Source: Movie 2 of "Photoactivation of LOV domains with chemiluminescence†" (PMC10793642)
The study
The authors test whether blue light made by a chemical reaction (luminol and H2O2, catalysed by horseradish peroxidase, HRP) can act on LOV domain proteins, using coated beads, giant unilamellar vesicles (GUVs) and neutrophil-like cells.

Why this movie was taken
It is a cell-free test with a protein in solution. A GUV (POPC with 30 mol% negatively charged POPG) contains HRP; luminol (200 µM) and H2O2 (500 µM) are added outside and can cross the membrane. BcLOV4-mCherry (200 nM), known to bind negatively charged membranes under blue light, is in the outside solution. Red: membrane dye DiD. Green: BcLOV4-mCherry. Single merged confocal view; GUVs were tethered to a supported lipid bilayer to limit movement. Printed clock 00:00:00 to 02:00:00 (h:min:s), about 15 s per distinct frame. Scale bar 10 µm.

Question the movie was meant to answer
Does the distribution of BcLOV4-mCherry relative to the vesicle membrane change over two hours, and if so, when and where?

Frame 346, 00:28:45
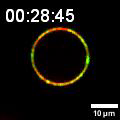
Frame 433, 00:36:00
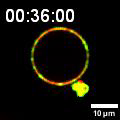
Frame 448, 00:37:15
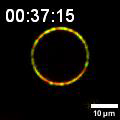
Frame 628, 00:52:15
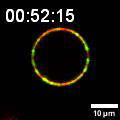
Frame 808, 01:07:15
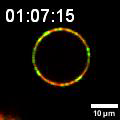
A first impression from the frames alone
Inward DiD-rich tubule nearly free of BcLOV4, rooted on the most protein-rich membrane patch. Seen: a straight DiD-bright projection points into the lumen with almost no protein signal, while the membrane at its base is among the brightest protein patches (clear at 51:30, 54:45 and 58:15). Established: a segment inserting into the outer leaflet should favour outward curvature. A scaffold that bends membrane inward should coat the tube. Inference: neither simple picture fits. BcLOV4 may be kept out of the narrow, negatively curved neck, or a tube formed by leaflet asymmetry may gather a protein ring at its mouth. An enclosed lipid fragment stuck beneath a cluster is the main alternative. Protein gathered at the neck but absent from the tube would be an unexpected curvature effect for this protein.

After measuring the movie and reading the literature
Protein-free lipid thread hangs beneath a protein patch
A short lipid thread with almost no protein appears repeatedly inside one artificial vesicle, more often than chance beneath a protein-rich patch of membrane; similar bare lipid is present before the protein binds and in control vesicles, so leftover lipid is the simplest, though unproven, reading.

What is missing comes first. Nothing here tests whether the thread is open to the outside, and there is no movie of these vesicles without BcLOV4. Cause and mechanism are therefore untested, and everything concerns one vesicle and probably one object.

The thread is real. From 31:45 to 1:04:15 a thin DiD-bright projection, 2.0-3.7 µm deep, passes threshold in 26 of 131 frames, 11 strongly. It points in many directions, so scanning does not make it. It is nearly free of protein in 17 of 17 measured frames: green/red 0.00-0.23 against 0.81-1.02 on the ring. Saturation and channel delay do not explain this.

The claim about its root is weaker than first written. Mean base protein is 1.91 times the ring median against 1.36±0.06 for matched angles, but only 12 of 26 sightings exceed the 95th percentile of matched frames, and the ring maximum is nearby in 13 of 26. Five sightings have ordinary bases (1.05-1.50), including two clear ones, 646 and 649. The sightings form two time blocks, so the test is not 26 independent trials. An unbroken bridge to the membrane is seen in 13 of 26, and 595 looks detached.

The curvature interpretation is not supported. Bare DiD specks were in this lumen at 2:15, before much protein bound, and at 24:15-24:30, when the membrane was coated. In the source's S16, 1 of 3 control GUVs holds many specks at time zero and 1 of 3 has an inward spike on a membrane with hardly any protein, so strong BcLOV4 recruitment is not required for such a structure. Of 101 sightings of rich patches, 10 have a thread at their root, though a thread out of plane would be missed. Leftover lipid inside the vesicle is the simplest account, about 60%. Against it: specks are round, the thread is linear, no lumen structure is detected for 28 frames between them, and the root enrichment remains unexplained.

A true inward tube not made by BcLOV4 is the main rival. Charged vesicles form such tubes without protein, but this was specific to electroformation, and these were gel-assisted. An aggregate docking at frames 322-328 is another possible source. Influenza C M1 coats the inward tubes it drives; ESCRT-I/II stay at the neck. What is left as new is one thread associated with protein-rich membrane. The passages read and the figures of this vesicle do not show it. An impermeant outside dye with fast z-stacks, with and without BcLOV4, would decide.

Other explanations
1. Inward nanotube continuous with the membrane, not made by BcLOV4, with protein held in immobile clusters at its mouth or a closed neck: about 22%. For: connected, linear look; spike in a low-protein control; ring radius falls about 3%, a small change that may be fit or focus. Against: inward tubes in charged GUVs were specific to electroformation and not preferred in gel-assisted PG vesicles, and these were gel-assisted.
2. BcLOV4 makes the inward tube or is sorted by curvature to its neck: about 8%. For: root enrichment; thread only after binding. Against: of 101 sightings of patches at least 1.9 times ring median in 382-772, 10 have a thread at the root (sightings, not distinct patches, and threads out of plane would be missed); only 12 of 26 roots exceed the 95th percentile; no growth seen; a spike occurs with little protein.
3. Lipid-protein aggregate docking from outside delivers patch and thread: about 8%. For: aggregate with a red vesicle at 322-328, before the first thread at 382. Against: no passage inward seen.
4. Imaging artefact: about 2%. Against: many frames and directions, low saturation, no green-only threads.

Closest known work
Nearest: PMC6081385 (passages opened): charged DOPC/DOPG GUVs show inward lipid nanotubes with no protein. Same: PG vesicle, inward lipid tubes. Differs: electroformed; gel-assisted PG vesicles had no inward preference; no protein at a mouth. Left as new: only the association of one thread with protein-rich membrane.
PMC5264427 (passages opened): influenza C M1 clusters on negative GUVs and drives inward tubules; there the tubes carry protein, and controls had none.
PMC3475702 (passages opened): ESCRT-I/II sit at the bud neck and are absent from the bud; same neck pattern, but round buds and dedicated machinery.
PMC9800321, PMC11214096, PMC11187966: search hits only, not opened.

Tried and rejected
A fixed red threshold flagged ring blur, replaced by a residual against a running median. First ring fit hit its limit, replaced. Saturation, channel delay and random base placement tested. Withdrawn on rechecking: "hundreds of patches without a thread" (counted: 91 of 101 patch sightings) and "probably thickened patch". No ending event was seen after 772. Searches found no BcLOV4 tubulation paper.

